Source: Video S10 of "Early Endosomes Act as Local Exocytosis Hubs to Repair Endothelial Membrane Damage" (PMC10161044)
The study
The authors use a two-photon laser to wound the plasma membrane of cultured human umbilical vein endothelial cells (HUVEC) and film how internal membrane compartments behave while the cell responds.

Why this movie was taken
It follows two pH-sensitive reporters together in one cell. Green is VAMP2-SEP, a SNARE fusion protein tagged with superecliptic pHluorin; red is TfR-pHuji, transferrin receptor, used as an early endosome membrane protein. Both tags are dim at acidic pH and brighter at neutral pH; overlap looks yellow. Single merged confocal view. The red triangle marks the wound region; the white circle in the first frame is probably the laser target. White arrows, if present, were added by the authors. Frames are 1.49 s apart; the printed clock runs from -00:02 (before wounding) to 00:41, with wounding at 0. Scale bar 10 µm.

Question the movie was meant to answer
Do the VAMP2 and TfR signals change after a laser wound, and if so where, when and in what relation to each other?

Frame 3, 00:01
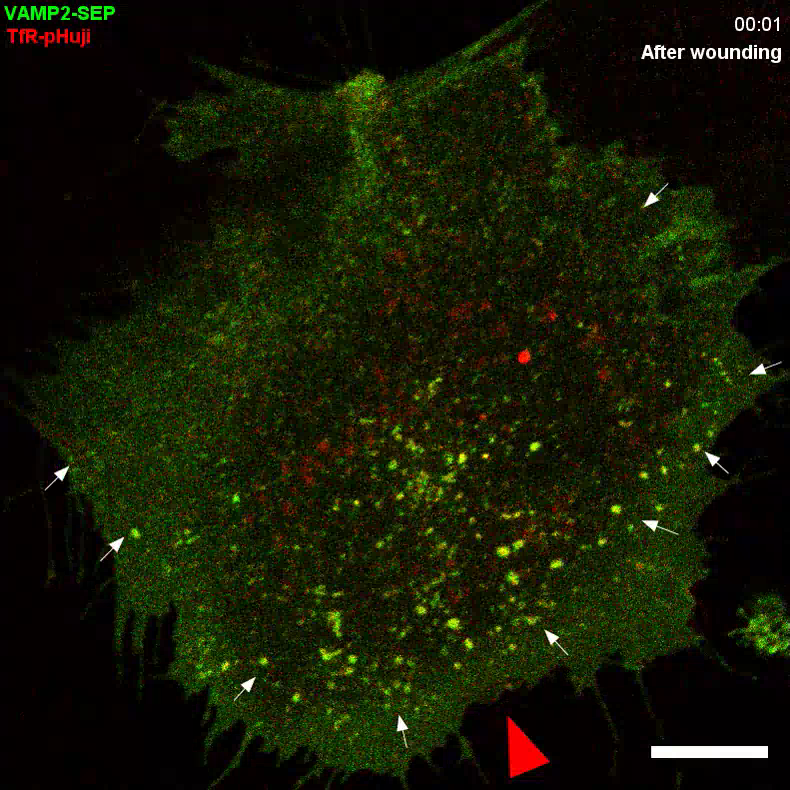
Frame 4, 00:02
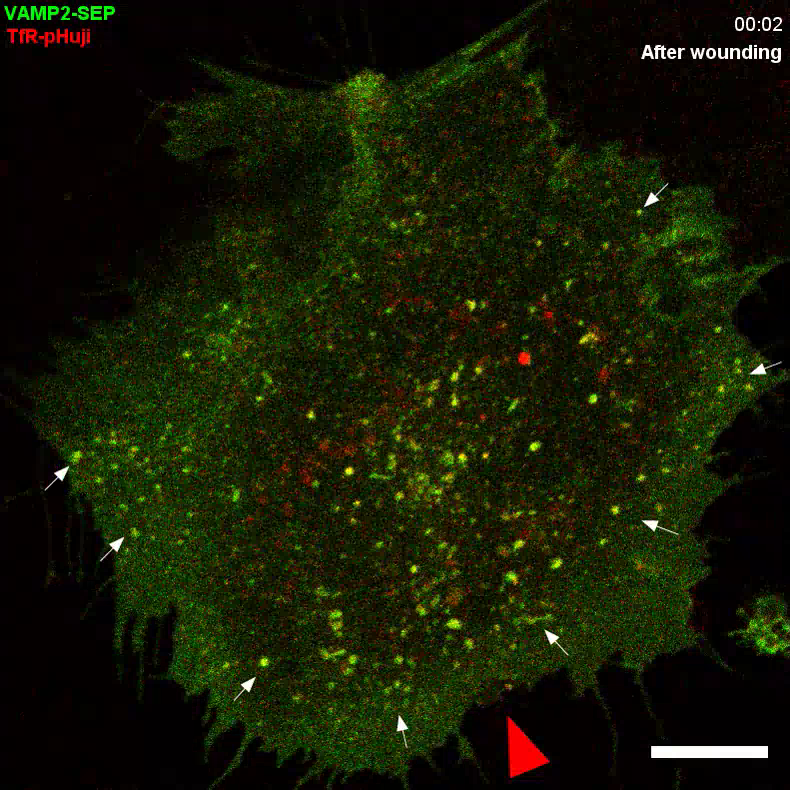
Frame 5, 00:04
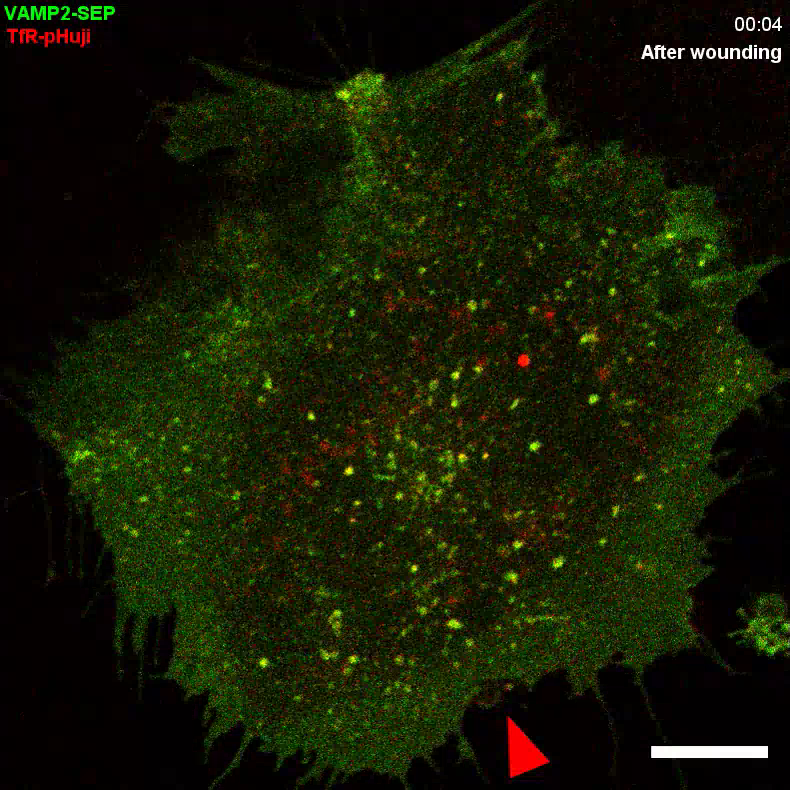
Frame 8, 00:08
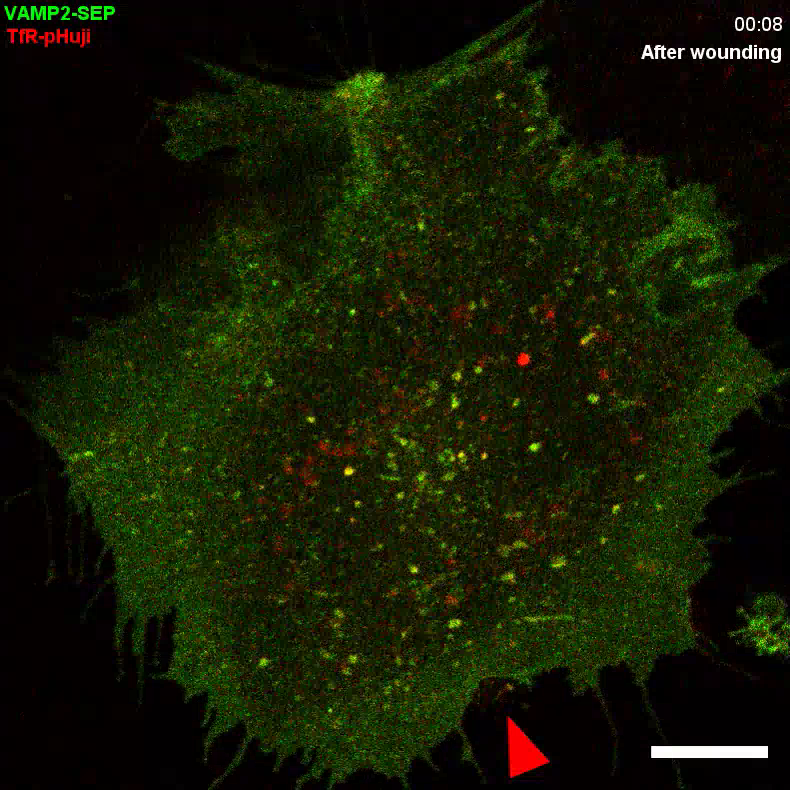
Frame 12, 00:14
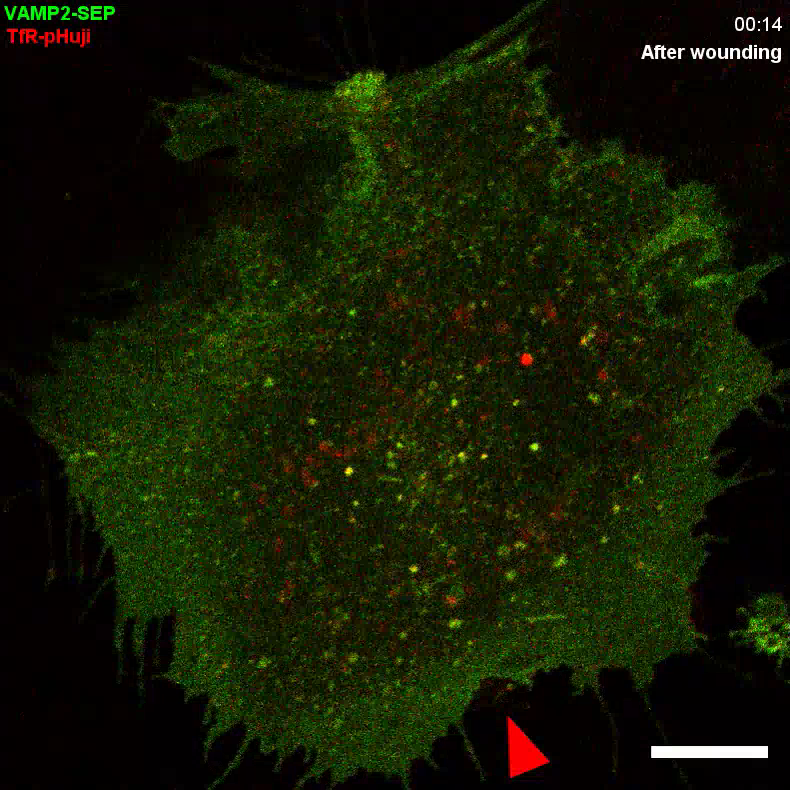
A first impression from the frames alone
A responding compartment spreads its VAMP2 and TfR along a line instead of into a round patch. Seen: a compartment that lights up after wounding becomes a streak. Per the notes it lengthens from about 3.5 µm (00:02) to over 6 µm (00:05) at nearly constant summed signal, then shortens, fragments in place and sinks into the haze by about 00:20. A shorter streak with similar orientation persists in the centre to about 00:23, and the notes describe a third on one flank. Known: proteins released by ordinary full fusion spread in two dimensions and dilute in all directions. Inference: spreading along one line with conserved signal suggests cargo entering a pre-existing tubule, a surface groove or ridge, or a corridor bounded by cortical actin. Alternatively, a tubular endosome opened and neutral pH or cargo spread along it. This may be an exocytic route distinct from the round spots. The streaks lie close to the horizontal scan axis, so a scan or stage artefact must be excluded, although their persistence in place argues against one.

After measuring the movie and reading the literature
One wounded cell: an endosome extends a line
In one blood-vessel lining cell, one of many compartments that light up after a laser wound sends out a thin arm about 5 micrometres long at roughly 0.9 micrometres per second and then draws it back, which looks somewhat more like a growing membrane tube than like proteins spreading by diffusion, though the cause was not tested.

This concerns one event in one cell. The tests that would settle its cause (microtubule block, low-pH pulse during the streak, raw channels, rotated scan, more cells) cannot be run on this movie, and the two other informative movies gave no repeat.

When the endothelial cell is wounded, many compartments carrying VAMP2 and transferrin receptor brighten. Two bright neighbours stay round and keep their radius for twelve frames. One compartment, 7.4 µm from the wound, differs. Not visible as a line beforehand, it appears as a short bright body at 00:01 and becomes a thin line in both channels. The body stays put while a tip moves away at 0.90 ± 0.05 µm/s to about 4.8 µm at 00:05, then withdraws at about 0.34 µm/s, pauses, and is fragmentary by about 00:26. The line is never wider than the optical limit.

Protein diffusing from a patch should slow as it goes. A steady front fits frames 3-6 better than two diffusion models (chi2 215 against 313 and 357). I therefore favour a tubule growing from a neutral-lumen endosome, at about even odds. Several results go the other way. The body's summed signal falls by 41% in green and 50% in red during growth, as draining would predict. Green frames 3 and 5 on their own prefer a Gaussian to a plateau. Even the best joint fit is poor, and its noise estimate is probably too low. Red is not independent of green (r = 0.56), and the strongest random lines score as high as the streak. Both clean lines are nearly horizontal, though drift is negligible. A motor is inference only; kinesin pulls such tubes in vitro.

Signal is not constant overall: green nearly doubles from frame 3 to 6, though it rises only 26% from frame 4. The central streak appears at full length, 2 µm, and only shrinks; the flank streak is a row of blobs. So one of two clean lines extends.

The paper counts such objects as clusters; one of its arrows marks this streak's origin. It traces tubular endosomes by electron microscopy, and low pH quenches its receptor clusters, but that was not done on this streak. I found no live extension in the parts opened; S11, S19 and S20-S22 were not viewed. The nearest paper opened, on persistent receptor fusion in neurons, already suggests tubules connected to endosomes. What remains new is one line seen to lengthen and withdraw after a wound.

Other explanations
1) Existing tubule or channel filled from one end by diffusing membrane proteins after fusion (the reader's main idea): 25%. For: fixed body that dims during growth, same line throughout, plateau not favoured in green frames 3 and 5. Against: front does not slow; worse joint fits; arm gains more than body and left side lose; lit end retracts.
2) Surface groove, ridge or actin corridor: 8%. For: the paper itself suggests cytoskeletal restriction. Against: same kinetics. Two bright spots nearby do not widen (sigma 0.26-0.29 and 0.25-0.32 µm, 12 frames); a third, fainter one was too noisy to use.
3) Row of puncta lighting in turn: 8%. For: rising sum, beading, puncta at x about 498 and 515 px. Against: continuous unresolved line in frames 6-9 and orderly withdrawal.
4) pH front along an existing acidic tubule: 5%. Against: pH should even out over a few µm much faster than 4 s (established knowledge, not measured).
5) Scan, display or compression artefact: 4%. For: both clean lines are near-horizontal; elongated detections within about 10 degrees of horizontal rise from 21 of 143 to 38 of 175 after wounding, where 3 of 18 tested angles would give about 29. Against: drift at most 0.3 px, slight arch, round neighbours, not present before wounding.

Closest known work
NEAREST OPENED: PMC4217495 (passages read): TfR-SEP persistent fusion events in neurons, more frequent with calcium ionophore; its discussion suggests recycling tubules connected to endosomes as one explanation. Same: reporter, persistence, calcium, tubules proposed. Left as new: a line seen to lengthen and withdraw after a wound, once.
PMC10161044 (source, passages and figures): same movie; EM tubular endosomes; no live extension found.
PMC7090928 (passages read): kinesin and growing microtubule tips extend and retract membrane tubes in vitro.
PMC9081326 (passages read): KIF13A and recycling-endosome tubule elongation without wounding.
PMC7725609 (passages read): tubular endocytosis in repair after pore-forming toxin in caveolin-1-null fibroblasts; endocytic tubules from the plasma membrane.
PMC10400899 (passages read): TfR-SEP kiss-and-run against diffusion in dendrites.
PMC6280653, PMC4571095: abstracts only.

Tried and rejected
First along-line background distorted the frame-3 sum, so a trimmed background was used. Per-frame Gaussian against plateau was inconsistent (BIC differences -17 to +39 in green) and several fitted tip widths sat at their lower bound. The red thresholded length is too noisy to use. The cell-wide line detector mostly flags doublets and noise (143 pre, 175 post), so no tubule count is claimed. Rejected: constant signal throughout, a third linear streak, spreading of the central streak. Withdrawn from my first draft: 'the body does not dim'; its peak is steady over frames 4-8 but its summed signal falls over frames 3-6. Not run for lack of calls: bootstrap of the joint fit, inspection of the highest null lines, and opening S11, S19 and S20-S22.

